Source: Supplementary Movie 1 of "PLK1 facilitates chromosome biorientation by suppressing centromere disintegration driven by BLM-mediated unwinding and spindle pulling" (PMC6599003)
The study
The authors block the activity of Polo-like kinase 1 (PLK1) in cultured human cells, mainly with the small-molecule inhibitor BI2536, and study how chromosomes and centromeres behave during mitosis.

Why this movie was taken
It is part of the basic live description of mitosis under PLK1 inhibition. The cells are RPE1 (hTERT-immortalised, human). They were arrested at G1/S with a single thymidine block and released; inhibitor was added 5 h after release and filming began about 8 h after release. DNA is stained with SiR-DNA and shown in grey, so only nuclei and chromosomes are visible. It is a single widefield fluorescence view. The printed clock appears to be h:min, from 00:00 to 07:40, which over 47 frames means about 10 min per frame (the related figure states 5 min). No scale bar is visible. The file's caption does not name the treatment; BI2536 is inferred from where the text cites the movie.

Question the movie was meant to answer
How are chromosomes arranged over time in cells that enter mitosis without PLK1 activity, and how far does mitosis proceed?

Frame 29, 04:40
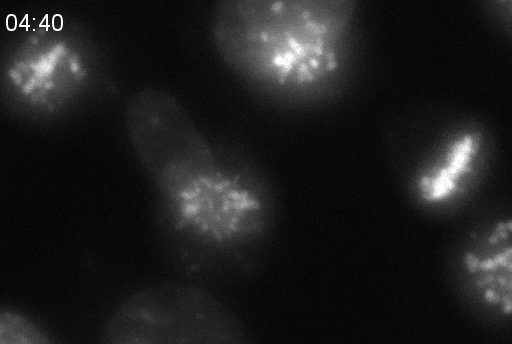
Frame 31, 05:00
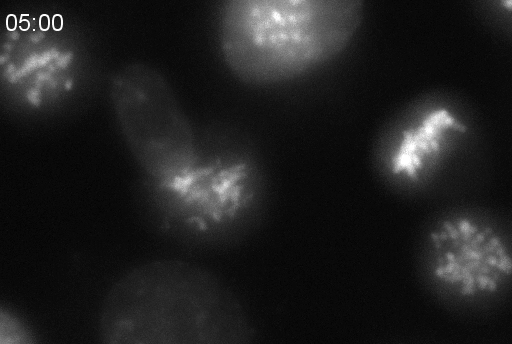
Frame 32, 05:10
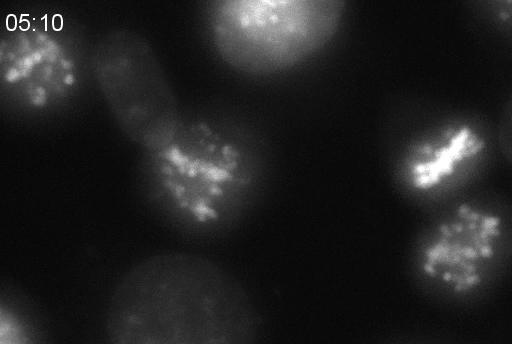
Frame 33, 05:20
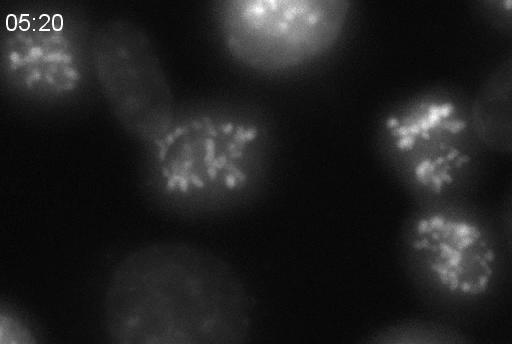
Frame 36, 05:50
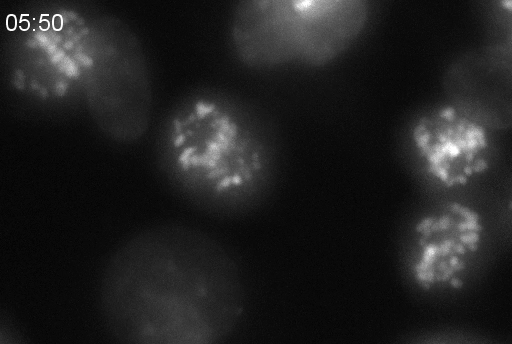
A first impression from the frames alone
A formed plate fails as a block toward one face while the rest of the bar holds. Seen: the tight bar is bent at 05:00, stays dense at 05:10, and at 05:20 a sizeable ragged cluster sits off one face while a straight residual bar persists. By 05:40-05:50 the chromosomes are spread around the mass again. Established: ordinary cohesion fatigue is usually slower and would not by itself predict one-sided loss. Inference: many chromosomes may have lost one sister's attachment to the same pole, or one half-spindle may have weakened first. Centromeres rupturing independently should send material both ways. The upper-left cell hints at the same order, with a group off one face at 04:20 and both faces populated by 04:30. That would point to pole asymmetry, such as older versus younger centrosome, which the notes do not consider.

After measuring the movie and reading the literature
One chromosome line breaks up unevenly, cause untested
In one drug-treated dividing cell about a third of the chromosome signal left the central line on one side within ten minutes, which looks like an uneven example of the breakdown the authors already describe, and nothing in these movies can show whether one spindle pole is responsible.

The test this idea needs cannot be run here: no movie marks the older pole, images are single views, and the interval is 10 min. What follows is what can be seen.

In 1 cell of 5 compared by eye, a formed chromosome bar lost a large block to one face. The right-hand cell is a tight bar at 04:40-04:50, roughens by 05:10, and at 05:20 has a straight residual bar plus a separate cluster off its lower-right face. The cluster holds 29-37% of the signal by background choice, against 3-4% in a distinct body toward the other face; a second profile peak lies 40 px out on the cluster side and none on the other. The loss is unequal rather than purely one-sided: by 05:30 two bodies lie opposite and the cluster side has become an arc or ring. That resembles a lopsided version of the figure-8 that the paper names metaphase collapse.

Pole asymmetry is not established. Movies 3 and 4 (2 of 2 comparable) lose chromosomes to both faces from the first clear exits. The upper-left cell, offered as support, has bodies mainly off one face at 03:50, the other at 04:10-04:20, and both at 04:30. The plate's position in the cell flips between frames, so a face cannot be tied to a pole; this also weakens the upper-left cell as evidence against.

Several results go the other way. First exits look unequal in 4 of 5 cells. In the main cell 7 against 1 blobs gives p of about 0.07, and a conversion to about 15 against 2 chromosomes would give about 0.002, so independent, equal exits are a poor fit unless losses are grouped or bodies are out of plane. An automatic asymmetry score failed to separate the event from an intact plate, so the measured claim rests on hand polygons and profiles.

The collapse is reported, and a BI2536 series in Fig. 1a shows a residual bar with unequal loops. The authors plot durations, not sides; I found no mention of centrosome age in passages read. Gasic and colleagues reported more stable kinetochore microtubules and biased unaligned chromosomes at old centrosomes, and measured that under BI2536 in HeLa (outcome unread).

Conclusion: seen, an uneven instance of a reported collapse; untested, its cause. A pole-age bias in loss from formed plates remains open at about 0.1. Faster 3D imaging of many cells with a mother-centriole marker would decide.

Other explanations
1. Pole asymmetry (old versus young centrosome, or one weaker half-spindle in this cell). About 0.2. For: the size of the imbalance, 4 of 5 unequal first exits, and k-fibres more stable at old centrosomes in RPE1 and HeLa. Against: both faces in Movies 3 and 4, opposite faces in turn in the upper-left cell. No pole-age marker, so untested.
2. Whole spindle or bar shifted to the upper-left edge and left a set behind. About 0.1. For: position flips between frames, bar and cluster lie either side of the approximate cell middle. Against: the plate in frame 31 was similarly eccentric without shedding.
3. Neighbour-cell, segmentation or display artefact. Below 0.03: the cluster is separate from the lower neighbour at 33 and in the same cell's mass at 34.
4. Ordinary cohesion fatigue. Not excluded by a DNA-only channel; the loss came 30-40 min after the tight plate, whereas ProTAME-arrested cells mostly hold longer (Fig. 1c).
5. Anaphase attempt. Unlikely: a bar remains and no BI2536 cell enters anaphase in Fig. 1b.

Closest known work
Nearest overall: PMC6599003 (source, opened): same cells, drug and collapse; does not score which side goes first.
Nearest for the pole idea: PMC4579388, Gasic 2015 eLife (opened in passages): unaligned chromosomes are biased to the old centrosome, k-fibres there are more stable, and Fig. 3L measures that proportion in HeLa under Plk1 inhibition (100 nM BI2536, 2 h); I did not read that panel's outcome. Left as new: only whether loss from an already formed plate has a pole bias, which is untested here.
PMC3149067, Stevens 2011 (opened in passages): plates scatter by uncoordinated partial cohesion loss in long arrest; different cause and time; no side bias in passages read.
PMC7803464 (opened in passages): Plk1 with astrin-kinastrin in plate maintenance; no side bias found.
PMC6816413 (opened in passages): the authors' commentary restating the figure-8 and polo routes.

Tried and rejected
Automatic strip-based asymmetry score: did not separate the event from an intact plate, and misplaced the bar in scattered cells. Cell outline from dim cytoplasm: only approximate because of neighbour and glare. Total intensity before and after: rejected for saturation. Test of a common exit pole across cells: cannot be run, no pole-age marker. First profile script failed, rerun. My first draft named chance as the likely cause; the blob and signal imbalance do not support independent chance well, so that was narrowed.

